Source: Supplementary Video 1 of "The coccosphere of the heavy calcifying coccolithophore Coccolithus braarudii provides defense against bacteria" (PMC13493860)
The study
The authors work with C. braarudii (diploid strain RCC1200, grown together with its own bacteria), a marine alga normally enclosed in a coccosphere, a shell of calcium carbonate plates called coccoliths. They strip the shell chemically and compare how calcified and decalcified cultures respond to added marine bacteria such as Phaeobacter inhibens.

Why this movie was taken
It belongs to the first part of the work, which tests the decalcification method. Cells were decalcified with EDTA (0.02 M, 5 min), then washed and resuspended in fresh medium. The caption mentions no added bacteria. The methods describe phase-contrast time-lapse with a 10× objective, in a sealed channel chip at 14 °C under a timed ring light (cultures were kept on a 12:12 light cycle). Single greyscale panel, no fluorescent marker. One frame per hour for 100 h; the clock in hours is printed at top left. Scale bar 20 µm.

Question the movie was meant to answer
What happens to individual cells, in appearance and number, over the 100 h after EDTA treatment?

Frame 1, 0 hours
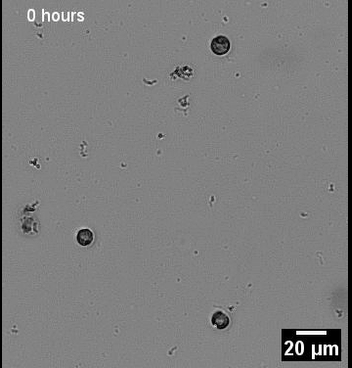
Coccolithus braarudii is a single-celled calcifying alga. From work on this and related species, each diploid cell builds calcite coccoliths one at a time inside a Golgi-derived vesicle, then secretes them onto its surface, where they interlock over a layer of organic scales. Photosynthesis in its plastids powers this and, in a day-night cycle, growth and division. EDTA dissolves the shell by chelating calcium. It should barely enter cells in 5 minutes, so the calcifying machinery may survive, and fresh medium restores the calcium it needs. The movie asks whether stripped cells die, stay naked, recalcify or divide, with only the culture's own bacteria present.

At 0 hours, three cells are naked or nearly so: each is a smooth, round protoplast about 11–13 µm across, with no rim of overlapping plates. Their dark, textured interiors, probably plastids and other organelles, and intact outlines suggest that they survived stripping, though one frame cannot prove viability. The lowest cell has a small bright spot at its edge and a thin arc beside it, possibly leftover calcite or shed scale material. The paler, granular body at the left may be a ruptured cell. The scattered clumps are probably shell remnants, organic debris or bacteria, which cannot be told apart here.

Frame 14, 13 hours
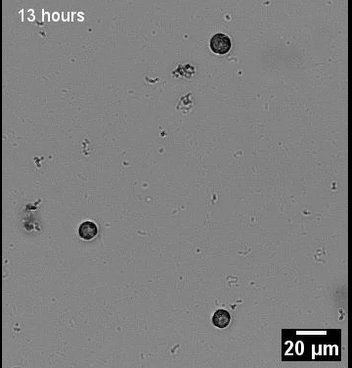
The three naked cells stay intact through 13 hours but have neither divided nor built a visible coccolith rim. The left cell swells and then partly recovers: its diameter rises from about 11 to 13–14 µm by 4 hours and falls back to about 12–12.5 µm by 13 hours. Its neighbours widen by only 7–9%, so a shared focus shift is an unlikely cause. Swelling followed by shrinkage is not growth; it fits volume regulation after the EDTA and wash. Around the peak, from 3 to 8 hours, this cell's margin shows a notch beside a dark inclusion, with a small dark piece standing in the gap at 4 hours, and the outline is closed again by 9 hours. Material may have been expelled through a fragile surface, but this is a guess.

The inclusion lies near the edge at 1 to 3 hours, closer to the centre at 6, and at the periphery again from 8 hours. This may be organelle movement or the unshelled cell rotating; a forming coccolith cannot be identified. The lowest cell loses its edge spot and notches and becomes rounder, consistent with surface recovery or shed residue.

Meanwhile, faint curved chains appear and lengthen between the cells, and some small clusters expand in place. These are probably the culture's own bacteria growing, perhaps on released organic matter, though settling may add some. The pale body at the left loses its outline, supporting a disintegrating cell.

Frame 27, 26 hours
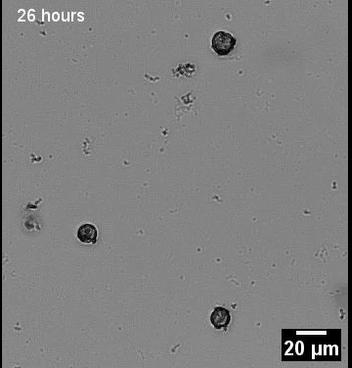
All three cells are probably rebuilding their shells. Each starts this interval nearly smooth, then gains projecting edges: small bumps on the top and lowest cells by 15 hours, and a distinct knob on the left cell by 17 hours. By 26 hours the top cell is angular, about 16 µm across instead of 14, and the lowest has several projections. The gradual build-up on intact cells fits coccoliths being secreted one by one, each standing out at the edge until neighbours interlock with it. Membrane blebs or attached bacteria and debris remain possible, because no individual plate is resolved.

The projections shift around the cell margin between frames, which favours whole-cell rotation for the earlier internal rearrangements too. No cell has divided or been lost. Several faint chains and clusters now loosen or fade rather than keep growing, so bacterial growth there is less certain; dispersal or loosening debris could contribute.

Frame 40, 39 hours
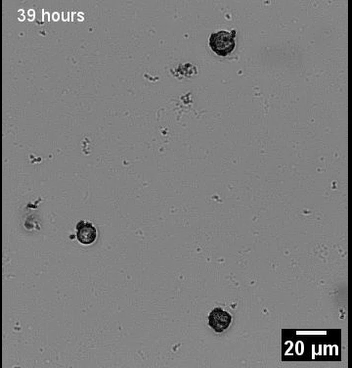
The cells probably keep secreting coccoliths, but at different rates and with different success at holding them. The lowest cell gains most: its few projections become a rough rim around nearly the whole margin by 32 to 39 hours, and it widens from about 13 to 15 µm. The top cell also thickens its irregular edge, with a distinct knob at 39 hours. Such all-round build-up fits a coccosphere reassembling better than a few isolated blebs, though single plates remain unresolved.

The left cell stays mostly smooth at about 13 µm, with its projections grouped on one side. Coccolithophores are known to release coccoliths at one region of the surface, so its plates may be accumulating there without spreading or interlocking. The group changes side every few hours, supporting whole-cell rotation. A fragment about 4 by 3 µm lies separate beside the cell from 34 hours, after a small knob had stood on that side at 33, and then stays in place. At 35 hours the cell's clump swings round against it and only looks like an extension. The fragment may be a poorly anchored coccolith or piece of one, since malformed coccoliths of this species often fail to join the coccosphere [PMC6175242], or debris that settled there. No cell divides or lyses, and the surrounding clusters barely change.

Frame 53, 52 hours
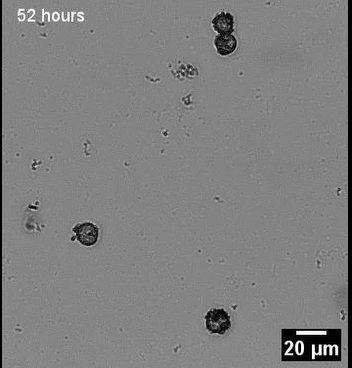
The top cell divides, the first division seen here, showing that at least one decalcified cell kept a working cell cycle as well as rebuilding its covering. It is still one angular body, about 21 by 18 µm across its projections, at 45 hours, but two joined bodies at 46. The daughters, about 14 µm each, have roughly half the volume of the 17 µm cell seen at 43 hours, which fits fission better than a second cell drifting in. They stay attached while the pair swings upright by 49 hours and holds that position.

The daughters differ: one has a knobbly rim nearly all round, while the other is smoother with projections mainly on one side. In this species the dividing cell's coccoliths rearrange to cover both daughters [PMC6175242], so the rebuilt plates were probably split unevenly.

The lowest cell widens to about 17 µm with a more complete, lobed rim, strengthening the case for recalcification. The left cell enlarges from about 13 to 15 µm but stays patchily covered, suggesting growth ahead of shell assembly. No cell is lost.

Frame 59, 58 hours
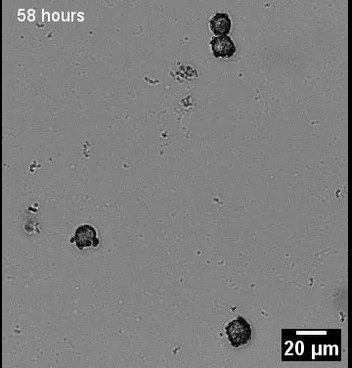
The cells probably carry on recalcifying, and both division products survive with intact outlines. The initially smoother daughter shows projections on both flanks by 57 hours and a knobbly rim around its free side by 58 hours, consistent with it making its own coccoliths to replace plates it did not inherit. Rotation could instead bring existing plates into profile. The daughters remain joined, probably held by interlocked plates or organic material.

The left cell still has mostly bare surface: its main knob shifts around the margin from hour to hour, and by 58 hours separate projections flank its lower half. One small fragment beside it stays in place throughout, so it is probably detached, perhaps a shed coccolith.

The lowest cell becomes angular, reaching about 20 µm in its long direction, as if larger plates now project. It moves about 15 µm, mostly after 56 hours, while nearby particles stay put. Diploid cells of this species lack flagella, so passive rolling is likelier than swimming. No further division or lysis is visible.

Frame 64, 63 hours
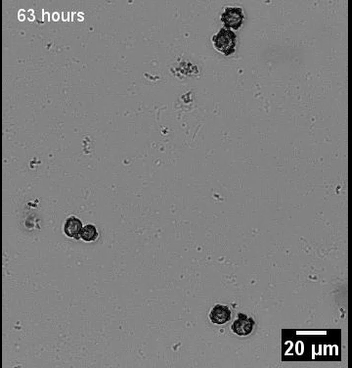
The two remaining founder cells divide, so all three decalcified cells have now completed a division, giving six intact cells and no visible lysis among them. The lowest cell is still one broad body at 59 hours, but two at 60 hours. A clear gap between the daughters by 61 hours contrasts with the top pair, still touching about 17 hours after dividing. Whatever bridges sisters, perhaps interlocked plates or scale material, evidently varies. At 60 hours one daughter has a thick crust on its outer side and a smoother flank, again suggesting unevenly shared coccoliths. The lowest cell's 20 µm length at 58 hours probably reflected preparation for division as well as projecting plates.

The left cell divides despite patchy cover, so a complete coccosphere is not needed. Two overlapping bodies appear by 61 hours and lie side by side at 63, each about 11–13 µm across and relatively smooth. Growth and division seem to outpace its shell assembly.

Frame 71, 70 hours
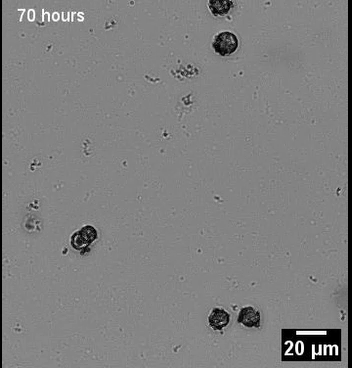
The six cells all survive this interval without dividing, but the sister pairs come apart at very different rates. The top sisters, joined for about 18 hours, separate between 63 and 64 hours, later than the 4–7 hours reported for this species with normal coccospheres [PMC6175242]. By 70 hours their centres are about 25 µm apart and one is partly outside the field. Whatever linked them has probably broken or been shed. The lowest pair, already parted by a narrow gap, keeps a centre spacing of about 16 µm until 69 hours and widens to about 20 µm at 70.

The left sisters stay joined, swinging through new orientations nearly every hour and overlapping at 69 and 70 hours. A lumpy clump near their junction turns with them and could be part of the link. Their exposed outlines remain mostly smooth, so shell assembly still lags. The fragment that lay beside their parent is still at its old spot at 64 hours, then shifts about 10 µm and rests from 67 hours, probably pushed by the rolling pair. At about 4–5 by 3 µm, it is much smaller than the coccoliths of the close relative C. pelagicus (about 9 µm [PMC7299995]), so a broken or malformed piece, or organic debris, fits better than an intact plate.

The remaining top cell shows a smooth flank at 70 hours after appearing knobbly, so rotation probably reveals incomplete cover.

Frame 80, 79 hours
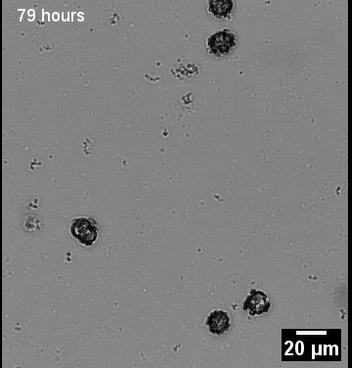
The six cells keep building their coverings, and none divides or visibly lyses, probably because the daughters are still regrowing between divisions. The remaining top cell, smooth-flanked at 70 hours, looks knobbly almost all round by 78 to 79 hours and widens from about 16 to 18 µm, fitting added coccoliths. It looked smoother again at 76 hours, however, so rotation still affects how complete the cover appears.

The lowest sisters drift back together at 72 to 73 hours before parting to about 28 µm between centres at 79, so any tether is probably lost. One moves in 8–9 µm steps while a small particle between them stays put, which again favours rolling over bulk flow. Its projections, up to about 5 µm, change side as it rolls, suggesting plates held loosely rather than interlocked.

The left sisters remain linked after about 18 hours. One carries most of the projections while the other stays smoother; their compact outline at 79 hours is probably overlap, not fusion.

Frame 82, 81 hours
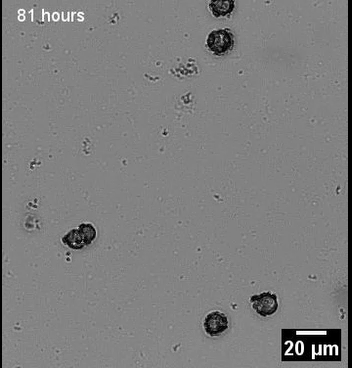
The left sisters are still two linked cells: the compact body at 79 hours opens into a pair about 24 µm long at 80 hours and stays that way at 81. This confirms overlap rather than fusion, and the link has now lasted about 20 hours. The larger, smoother outline is on one side of the junction at 80 hours and apparently on the other at 81, so the pair has probably rolled or tilted rather than grown.

The lowest sisters show how unevenly shell rebuilding can proceed after one division. One has a nearly continuous knobbly rim, while the other gathers its projections on one flank and exposes a smooth, rounded surface on the other. This fits plates inherited or secreted on one side that have not yet spread around the cell. The patchy sister rolls about 5 µm farther away, widening the pair's centre spacing from about 28 to 34 µm. No cell divides or lyses.

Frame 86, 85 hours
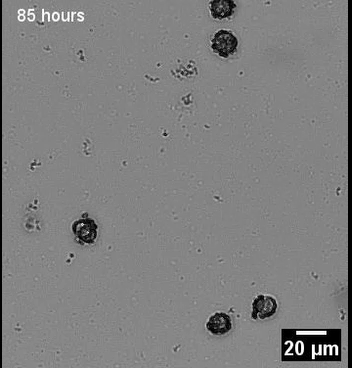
The six cells probably continue to assemble their coverings without dividing, and the left sisters are still linked about 24 hours after they became distinct. Their pair closes up at 82 hours, shows two intact outlines at 83, then narrows to a single profile about 16–17 µm across at 84 and 85. One daughter probably sits above the other as the pair rolls, so neither fusion nor loss of a cell is needed. A paler, lumpy fringe on one daughter at 82 hours is unlikely to be spilled contents, because both bodies look intact an hour later. Loosely held coccoliths or organic material fits better, and by 85 hours a separate knob and lobes project from the margin.

The lowest patchy cell now shows a dark strip along one flank, its end standing clear of the smooth protoplast across a notch. This resembles one or more plates seen edge-on and only partly attached, while the rest of the surface stays largely bare. The top cell looks smoother at 82 hours but knobbly again afterward, again fitting rotation.

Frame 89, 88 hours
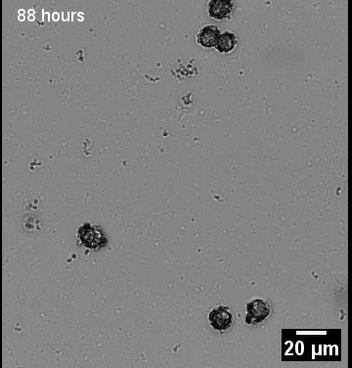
The top cell divides again, so a lineage stripped of its shell has now completed two rounds of growth and division and the count rises to seven. It is one knobbly body about 17 µm across at 85 hours and two joined daughters at 86, while its departed sister still sits at the field edge and so cannot be the second body. The daughters, about 14 µm each, have roughly half the parent volume. About 40 hours separate the two divisions, long enough for this line to regrow and recover most of its covering first. At 87 hours one daughter shows a smooth, largely bare flank, again fitting plates shared unevenly at fission.

The left sisters reappear as two intact cells at 86 hours, confirming overlap, then fold together again, still linked after about 25 hours. A new fragment roughly 4 µm long lies beside them at 88, possibly shed from their loose covering. The lowest sisters drift back to about 25 µm apart, neither dividing nor lysing.

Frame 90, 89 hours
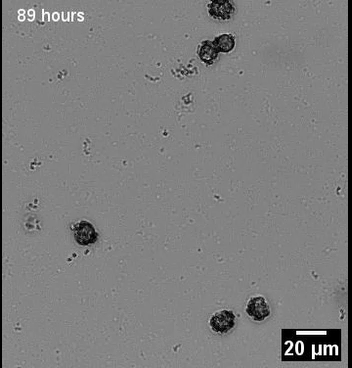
The newest sisters stay joined through 89 hours, about 3 hours after dividing. Their pair swings through roughly 45° while their centres stay about 12 µm apart, so whatever links them holds the spacing during passive rolling. One daughter now shows an almost smooth outline about 13 µm across, while the other keeps projections on its free side. This strengthens the case that the parent's plates were shared unevenly.

The patchy lowest cell looks knobbly nearly all round, and the side knob and smooth flank seen at 88 hours are gone. One hour is probably too short to secrete that much covering, so the cell has most likely rolled, bringing its existing plates into profile. Its sister remains about 25 µm away.

The left pair again shows a single profile, about 16 µm across with a small lumpy fringe, probably because the sisters are stacked. The three fragments beside it stay put as it shifts, confirming that they are detached. No new division or lysis is visible.

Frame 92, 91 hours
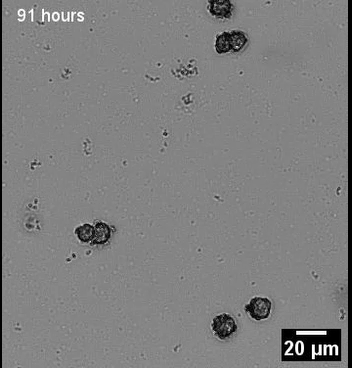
The seven cells neither divide nor lyse, and most of the change is whole cells rolling, which again exposes how unevenly they are covered. The left sisters reopen from their stacked profile into two intact bodies at 90 hours, still linked about 30 hours after they became distinct. The larger, rougher sister then trades sides with its smaller, smoother partner by 91 hours, and its pale, lumpy fringe goes with it. That fringe is therefore probably attached to this cell, as loosely held coccoliths or organic material.

The patchy lowest cell shows its side clump and smooth, bare flank again at 90 hours, and a side knob at 91. This supports rolling, rather than rapid secretion, as the reason it looked fully covered at 89.

The newest sisters stay joined while swinging through vertical and horizontal orientations. Their apparent centre spacing falls from about 12 µm to 8–10 µm, probably because the pair tilts, so the constant spacing noted earlier holds only when they lie flat.

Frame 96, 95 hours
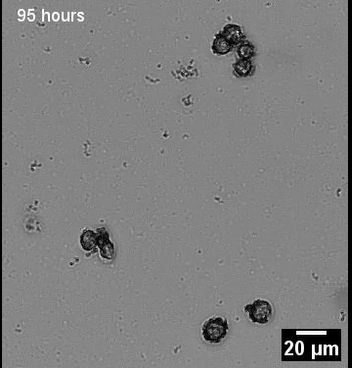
The departed top sister has very probably divided as well, giving two cell divisions in this lineage since EDTA and raising the count to at least eight. It is one body about 16 µm across at the field edge at 91 hours, and meets the newest sister pair by 92 to 93. At 94 hours only three bodies can be told apart, but by 95 four lie in contact, each about 11–14 µm across, as expected if it halved. An unseen cell drifting in with it is less likely but possible. Its division comes about 8 hours after its sister's, so cycle length varies. The regrouping probably reflects chance contact, perhaps helped by catching plates.

In the left group, the larger, rougher sister becomes bilobed at 94 hours and appears as a dark lump beside a smooth oval body at 95. It may be dividing despite sparse cover, though its loose fringe could form the lump. The lowest sisters remain single and intact, with the patchy cell's knob staying on one side.

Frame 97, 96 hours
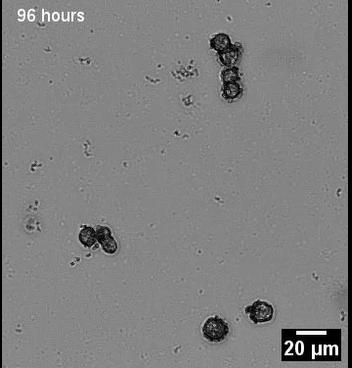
The larger left sister has very probably finished dividing, raising the count to at least nine cells. The dark lump at 95 hours is now a rounded body about 10 µm across, pressed against a second one of 10–11 µm. These matching outlines fit two daughters better than a loose fringe, with the undivided partner still attached beside them. This line divides again about 34 hours after its first split, compared with roughly 40 and 48 hours in the better-covered top line. Sparse cover therefore does not visibly delay the cell cycle, though this is only one lineage.

The top group straightens from a bent cluster into a chain of four distinct cells, strengthening the case that the departed sister divided. Two tight pairs, with centres about 10 µm apart within each, meet at a looser contact of about 13 µm, consistent with linked sisters and chance contact between pairs. The lowest sisters stay single and intact, one with its side knob.

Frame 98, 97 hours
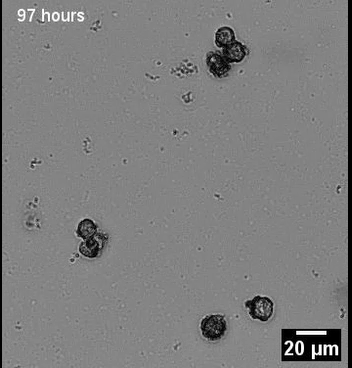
The cell groups rearrange as linked bodies without clear new division or lysis, and the contacts turn out to differ in stiffness. The top chain of four folds at its looser middle contact. The lower pair swings up beside the other two cells and shortens from about 23 to 18 µm, probably because it tilts and its members overlap. The upper pair stays tight, with its centres about 11 µm apart. This fits two sister pairs joined by a flexible chance contact, and four cells probably remain although only three bodies separate cleanly. A small particle uncovered beside the folding chain is no shed shell: it has lain at the same spot since 0 hours.

The left trio also rolls. One smooth cell lies above a rounded body whose darker inner edge overlaps a paler, lumpy area. That area is probably the third cell, tilted and partly out of focus, with some loose covering on it, because three rounded outlines were distinct an hour earlier and no cell has visibly burst. This view alone could not establish the count.

The lowest sisters remain single, and the patchy one keeps its knob on the same side.

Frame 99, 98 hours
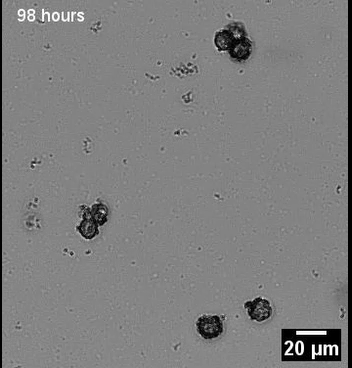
The left group turns as one linked cluster, and overlap now blurs its cell number. One smooth cell stays nearly in place while its partner and the pale, lumpy body swing together through about 135° around it. They keep nearly the same angle to each other throughout, so the pale body is firmly attached. It measures only about 7–9 µm and has no clear smooth outline, so loose coccoliths or organic material contribute. Three rounded outlines at 96 hours, and no visible bursting since, make a tilted, partly hidden daughter the likelier core, and the count stays at probably nine.

The top group packs from a bent row about 33 µm long into a cluster about 26 µm long. One body is pale and blurred, probably because it has been lifted out of focus as the cells pile up, and the fourth may be hidden.

The lowest sisters stay single. The better-covered one shifts 2–3 µm, and what looks like a knob on its rim is a particle that has been near this lineage since 0 hours, not newly shed shell material. No lysis is visible.

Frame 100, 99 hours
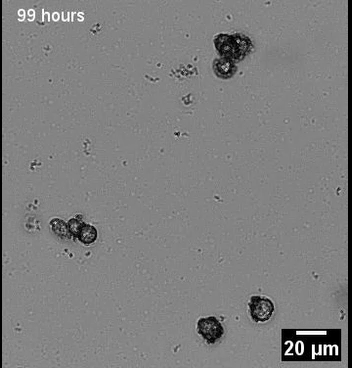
The left group opens into a row of three rounded bodies, which supports the division of the larger sister and a count of at least nine. The row is about 32 µm long. Its two clearest members have smooth outlines about 10 and 12 µm across, while the third, an oval of roughly 12 by 14 µm, is paler, probably because it is tilted or out of focus. Overlap probably hid its outline an hour earlier. A lump about 5 µm across still sits near the middle cell, so some loose shell or organic material is also present.

The top group rolls into a new arrangement. Three bodies separate clearly, and the fourth may lie in the dark overlap of the upper mass.

The lowest sisters remain single. The patchy cell's knob now merges with its thick flank while the opposite side stays smooth, consistent with rolling. Its sister shifts about 2 µm while the long-standing particle at its rim stays nearly in place, so that piece is not part of the covering. No lysis is visible.

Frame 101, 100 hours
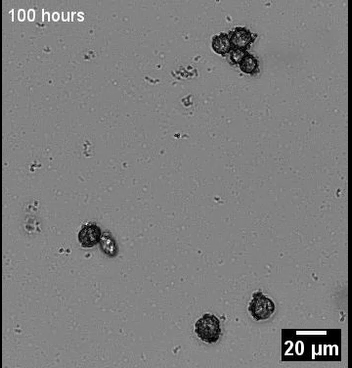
The top group opens out and shows four separate cells, each about 10–15 µm across with a knobbly rim, so the departed sister's division is now secure. The left group rolls again. The pale oval body swings to the opposite side of its partners, while a dark body about 15–16 µm across sits where the smooth cell was. That is larger than either compact cell at 99 hours, so the two are probably stacked. The oval now has bright internal spots, perhaps calcite or a focus effect, and its health cannot be judged.

The patchy lowest cell's knob shifts around its margin, fitting rolling. Neither lowest sister has divided in about 40 hours, but both have kept growing, from about 14–15 µm when they formed to 18–19 µm including their covering. That is about the size their parent had just before it divided, so they may be close to dividing themselves.

Over 100 hours, three stripped cells became at least eight, probably nine, with no visible lysis among them. EDTA treatment therefore left growth and division working, and probably calcification too. Shell recovery was uneven, and without resolved plates the covering's calcite content remains an inference.

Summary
*Coccolithus braarudii* normally secretes calcite coccoliths that interlock around the cell, while photosynthesis supports calcification, growth and division. After EDTA, three smooth protoplasts, 11–13 µm across, stayed intact but showed no clear rim through 13 hours; the left one swelled to 13–14 µm by 4 hours and then shrank back to about 12–12.5 µm. Projections appeared at about 14–17 hours. By 32–39 hours the lowest cell had a rough rim nearly all round, probably new coccoliths, whereas the left cell stayed patchy.

The top cell divided between 45 and 46 hours and the other two by 60–61 hours. A second round followed in one top daughter at 86 hours, in the other by about 95, and very probably in one left daughter at 94–96. The lowest daughters had not divided again by 100 hours, but had grown to about the size of their parent before it divided. Sisters often stayed linked and rolled together, so covering and cell number sometimes seemed to change when only orientation had. Three cells became eight for certain and probably nine. None visibly lysed, although a pale body, probably already damaged at the start, faded.

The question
Partly answered. Survival and division are clear: all three stripped cells are intact at 0 hours, the first sister pair is present at 58, six cells have formed by 63, and four separate top cells are visible at 100. The ninth cell rests on the three-body left group at 96 and 99 hours and is hidden by overlap at 100.

Appearance changes from smooth (0) to knobbly (58, 85, 100), which fits recalcification, but single plates are unresolved and calcite is not measured. Recovery is uneven, as the partly bare lowest cell at 85 hours shows. With three founders and no untreated control here, the movie cannot show whether EDTA slowed growth or how typical these cells are.

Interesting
1. Division does not appear to wait for a full shell. The patchily covered left cell divided by 61 hours, and a daughter very probably did so about 34 hours later while still attached to its sister. Fully decalcified cells of this species are known to complete division, but when germanium kept the coccosphere defective, joined pairs showed no further round [PMC6175242]. The left line may therefore differ because it can still repair its shell. Confidence is high for the first division and moderate for the second. Polarised-light imaging of calcite in many tracked lineages, with untreated controls, would test it.

2. All six divisions, including the probable one, fall between about 12 and 24 hours when folded onto a 24-hour day. Coccolithophores divide mainly in the dark [PMC6175242], so the light-dark cycle may gate division, but six related events could cluster by chance and the light phase is not shown. Logging lights and shifting their phase would test it.

3. Sisters stay joined longer where cover is poorer: about 1 hour in the lowest line, with the fullest rim, though its cells stayed close until 69 hours; about 18 hours in the top line; nearly 40 hours in the barest, left line. Daughters in intact cultures separated after 4–7 hours, and pairs with defective coccospheres stuck together where their polysaccharide layers touched [PMC6175242]. The same adhesion could act here. The difference in duration is clear, but three lineages cannot establish the trend. Lectin staining of that layer in pairs scored for calcite cover would test it.

